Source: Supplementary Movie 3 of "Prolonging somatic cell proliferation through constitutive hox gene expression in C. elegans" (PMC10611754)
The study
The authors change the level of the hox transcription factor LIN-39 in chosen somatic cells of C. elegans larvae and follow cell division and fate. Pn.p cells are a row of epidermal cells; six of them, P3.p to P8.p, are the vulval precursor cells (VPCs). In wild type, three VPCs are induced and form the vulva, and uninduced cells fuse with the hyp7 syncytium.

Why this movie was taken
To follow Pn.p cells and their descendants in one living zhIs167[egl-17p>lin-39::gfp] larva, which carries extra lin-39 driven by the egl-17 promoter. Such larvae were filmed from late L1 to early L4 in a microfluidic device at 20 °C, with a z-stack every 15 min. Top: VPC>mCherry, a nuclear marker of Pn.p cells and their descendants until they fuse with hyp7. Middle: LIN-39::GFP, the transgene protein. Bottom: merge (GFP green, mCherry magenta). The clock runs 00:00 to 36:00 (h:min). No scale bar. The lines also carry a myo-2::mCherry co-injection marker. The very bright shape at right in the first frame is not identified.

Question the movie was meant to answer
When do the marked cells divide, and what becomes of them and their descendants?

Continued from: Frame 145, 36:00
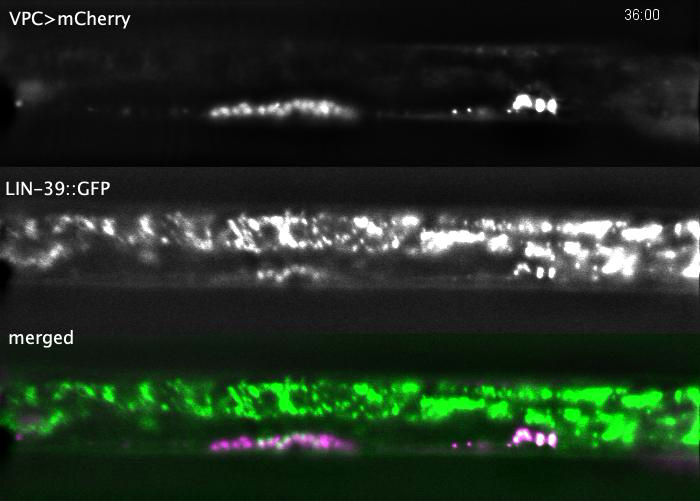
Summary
The vulval precursor cells are epidermal cells that wait undivided until induction by the gonad, and LIN-39 is known to keep them from fusing early. Here a ventral string of LIN-39::GFP nuclei at 00:00 was gone when a larva came back into view at 02:45. A VPC>mCherry row became traceable at 04:45 with seven spots; the rearmost was lost by 06:30. Six nuclei, plus a seventh ahead of the bright anterior cluster, then stayed single and marked until about 26:30. LIN-39::GFP was strongest in one central cell at 06:30, became clear in the two cells ahead by 10:15, and later rose in the rest of the row, least in the rear two.

All six row cells divided between 26:45 and 27:15. The outer two cells' daughters lost mCherry by 28:00, probably by fusing with hyp7, while the middle four lineages divided again by 28:45. A third round began at 29:30 and LIN-39::GFP declined. By 33:30 the descendants had drawn together and the central ones arched dorsally, as in early invagination. They kept this arrangement to 36:00.

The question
The movie answers this partly. Timing of the L3-type divisions is clear: single nuclei at 26:30, a first pair at 26:45, twelve daughters by 27:15, about sixteen marked nuclei at 28:45 to 29:00, then a third round from 29:30 that overlap prevents counting. An earlier round may have preceded the row's appearance. The authors' movie legend reports early Pn.p duplications and over-induction in this larva, and two cells ahead of the brightest sit unusually close from 04:45, but no such division is visible.

Fate is less clear. Four lineages probably continued and retained VPC>mCherry to 36:00, one more than the usual three. The foremost and rearmost row cells probably fused after one division; the seventh cell lost marker by 27:45 without a visible split. Membranes aren't visible, and cell numbering and final vulval fates stay unresolved.

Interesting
First, the row held about 26 hours, then divided within half an hour. A sibling larva of the same line (Movie 2) divides about five hours earlier, around 21:15 to 21:45, so the transgene alone doesn't set this delay; slower growth is a likely contributor. Filming non-transgenic controls alongside, timed by moults and gonad stage, would test for any LIN-39 effect.

Second, two neighbouring cells were equally high in LIN-39::GFP until 05:30; one then fell and recovered by 10:15. They ended as the two brightest lineages, beneath the central gonad nuclei. They may be duplicated sisters sharing P6.p's position, or P6.p and P7.p. The pattern is clear, the lineage unknown. Filming the same row continuously from L1, with a Pn.p marker and an anchor-cell marker, would decide.

Third, LIN-39::GFP fell while VPC>mCherry persisted, so cell loss or fusion cannot explain the fall. Dilution by division, promoter shutdown or degradation could. I am confident of the drop, not its mechanism. A photoconvertible LIN-39 fusion and a destabilised promoter reporter, imaged with membranes, would distinguish them.

